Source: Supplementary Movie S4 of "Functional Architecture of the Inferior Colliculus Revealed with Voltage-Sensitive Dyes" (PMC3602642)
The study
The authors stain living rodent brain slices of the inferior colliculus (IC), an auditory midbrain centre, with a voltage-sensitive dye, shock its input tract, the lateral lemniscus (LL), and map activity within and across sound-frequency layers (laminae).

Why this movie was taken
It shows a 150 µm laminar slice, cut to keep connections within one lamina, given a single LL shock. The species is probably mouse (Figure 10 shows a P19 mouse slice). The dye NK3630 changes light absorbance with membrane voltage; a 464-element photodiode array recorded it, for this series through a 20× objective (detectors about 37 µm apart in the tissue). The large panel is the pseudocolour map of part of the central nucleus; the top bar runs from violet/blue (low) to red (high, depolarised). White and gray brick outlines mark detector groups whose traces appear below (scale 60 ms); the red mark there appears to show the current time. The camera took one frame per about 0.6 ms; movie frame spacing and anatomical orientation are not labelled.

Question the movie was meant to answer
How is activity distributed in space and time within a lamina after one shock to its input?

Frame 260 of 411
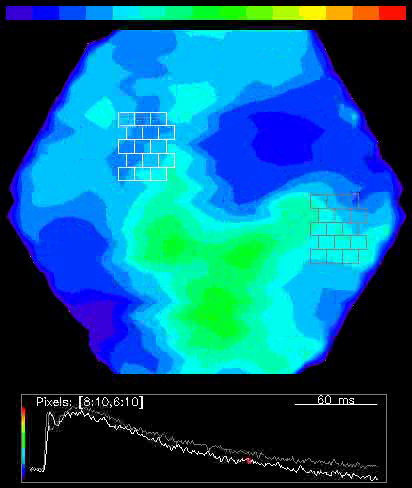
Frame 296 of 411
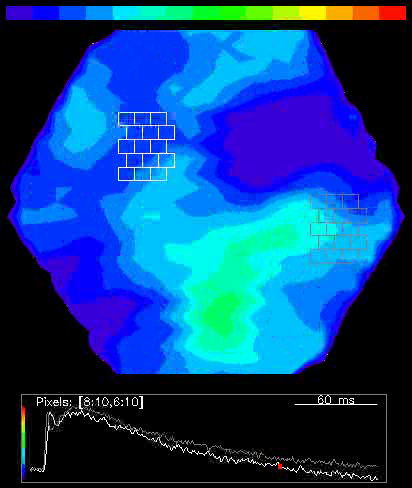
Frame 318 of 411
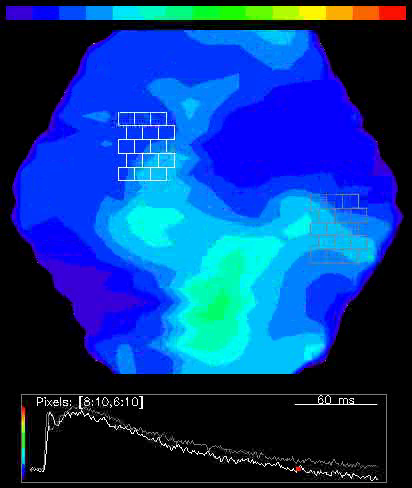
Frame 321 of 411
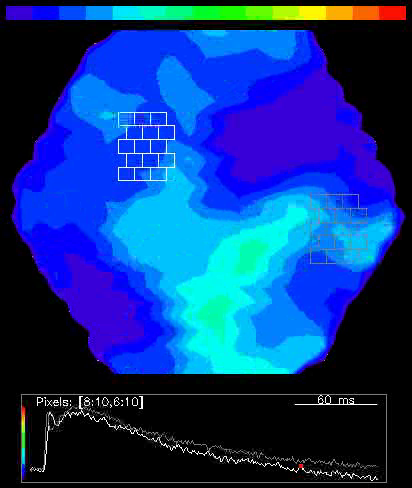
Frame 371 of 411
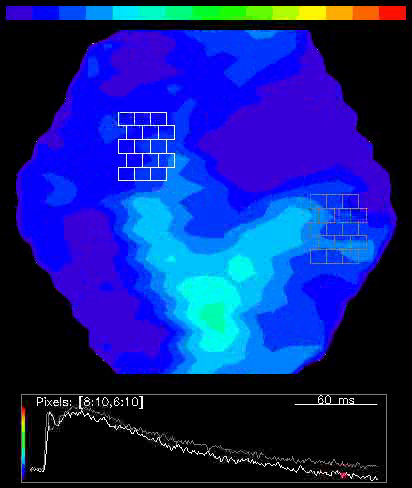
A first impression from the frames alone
The two sites drift further apart as the response ends. Frames and earlier trace readings: the gap between sites grows through the tail, from roughly 10% of peak rise near frame 260 to about 12% at 318, 14% at 371 and 20% at 411. The gray trace flattens slightly above baseline while the white trace keeps falling through it. Inference: two decays to the same rest with different time constants should eventually converge, so another component is probably growing or persisting, such as late hyperpolarisation on the white side, lasting depolarisation of neurons or potassium-loaded glia on the gray side, or uneven bleaching. A drift that is equal in fraction at both sites does not explain it.

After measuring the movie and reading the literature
Two brain-slice sites settle to different end levels
In one recording of one auditory midbrain slice, the plotted traces of two sites end at different levels after a single shock, but the colour map does not show the gap widening inside those sites, and slow instrument drift cannot be excluded as the cause.

A single shock to the lateral lemniscus depolarises this auditory midbrain slice for about 200 ms. The finding concerns one pair of sites in one movie. The tests that would settle it, unstimulated sweeps, a longer record and drug block in the same slice, cannot be run. The check that could be run, the colour map in the same boxes, went against the widening.

The traces do separate. Their gap is 11 % of peak near 150 ms, 14 % at 185 ms and 18 % at the end; white finishes 14 % of its own peak below baseline and gray 5 % above. But the gap was already 14 % at 135 ms, so starting at frame 260, a dip, makes an uneven rise look steady.

In the map the boxes stay about 0.7-1.1 colour bins apart from frame 260 on, and white hardly passes baseline until the last three frames. The display floor explains little of the mismatch, and the rest is unexplained. Rings around the boxes widen slightly. Across 154 unclipped blocks differences shrink (slope 0.83) and only 38 % of separated pairs diverge. Widening is not slice-wide.

The reader's main inference holds for the traces: different decays to one common rest fit badly. Site-specific end levels and site-specific ramps fit about equally well, so physiology and drift are not separated.

I lean to physiology at about 45 %. The map has a coherent band that stays depolarised beside zones below their baseline. In the paper's Figure 2E, 3 of 4 detectors dip below baseline after one shock and one does not; with AMPA receptors blocked all four tails are flat. Hyperpolarisation after depolarisation is reported for 94 events in 27 slices. A similar band in the train data disappears and returns within the stimulus cycle. All of this comes from other recordings or is matched by eye. Against it, none of the ten strips in Figure 10 clearly falls below baseline, and Figure 12's two traces overlap to the end. Drift takes about 30 %, display processing 15 %, glia and amplifier droop about 5 % each. No mechanism was tested.

No other movie repeats it (0 of 5 opened; one partly testable). The nearest known work opened is the source paper, which already plots such after-responses. What is left as new is a late gap between two plotted traces in one slice. The six searches found nothing closer. I score it low.

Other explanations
1. Site-specific slow drift (bleaching, lamp, perfusion, movement), about 30 %. FOR: one shared time constant plus two ramps (-0.059 and -0.016 px/ms) fits as well as anything; about 10 ms of pre-shock baseline is too short to measure such slopes (inference). AGAINST: NBQX and NBQX+TTX tails and the 640 nm traces look flat, but in other slices; the authors state bleaching was minimal.

2. Display or trace processing, about 15 %. FOR: trace and map disagree for white but agree for gray. AGAINST: the trace gap far exceeds trace noise; a weak rise appears in the rings.

3. Glial depolarisation on the gray side, about 5 %. The authors found no change after blocking glial transporter currents (n = 6 slices, p = 0.23); this does not test potassium-driven glial depolarisation.

4. Amplifier high-pass or lamp droop alone, about 5 %. RLI steps in Fig 2B sag, so both tails may be lowered, but the larger gray response should be lowered more (inference), the wrong direction for this gap.

5. Different decay constants to one common rest: rejected for these traces (AIC 1231, 627 and 576 for shared rest, ramp and offset, against 439-459 for site-specific ones).

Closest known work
NEAREST OPENED: PMC3602642, the source paper (only paper opened). Same: single LL shock, same dye, detectors ending above or below baseline after depolarisation (Fig 2E, 3C), and unequal late levels in a laminar slice (Fig 10Bii). Different: Figs 2E and 3C are transverse, their undershoots come earlier, and no gap between two sites is measured. Fig 13 has a train-evoked band of similar shape by eye. Left as new: only the pairwise late gap in the Movie S4 traces, from one slice.

Search abstracts only, not opened: PMC3810775 (separating extrinsic from local input in the IC), PMC4271495 (dye depolarisation and hyperpolarisation by layer in CA1), PMC2565671 (dye imaging with a glial inhibitor in spinal cord). None reports this in its abstract. Sivaramakrishnan and Oliver 2006, cited by the authors for plateau depolarisations, was not opened.

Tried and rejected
First trace extraction confused labels with traces and stopped short; redone and cleaned of label pixels and outliers. First box averages in the map risked outline contamination; repeated without outlines, in brick centres and in rings, and the flat box gap held. Floor clipping tested: explains about 0.3 bin of a 1.1-1.4 bin mismatch at the end. Slice-wide divergence tested and not found, with the caveat that unclipped blocks favour the more depolarised area. Six models compared jointly, plus one with two time constants and two ramps that did no better. Not done: deconvolution of AC coupling, numerical overlay of Fig 13C on the map, explicit repeated-frame test. Six literature searches gave no closer paper; no hit other than the source was opened.

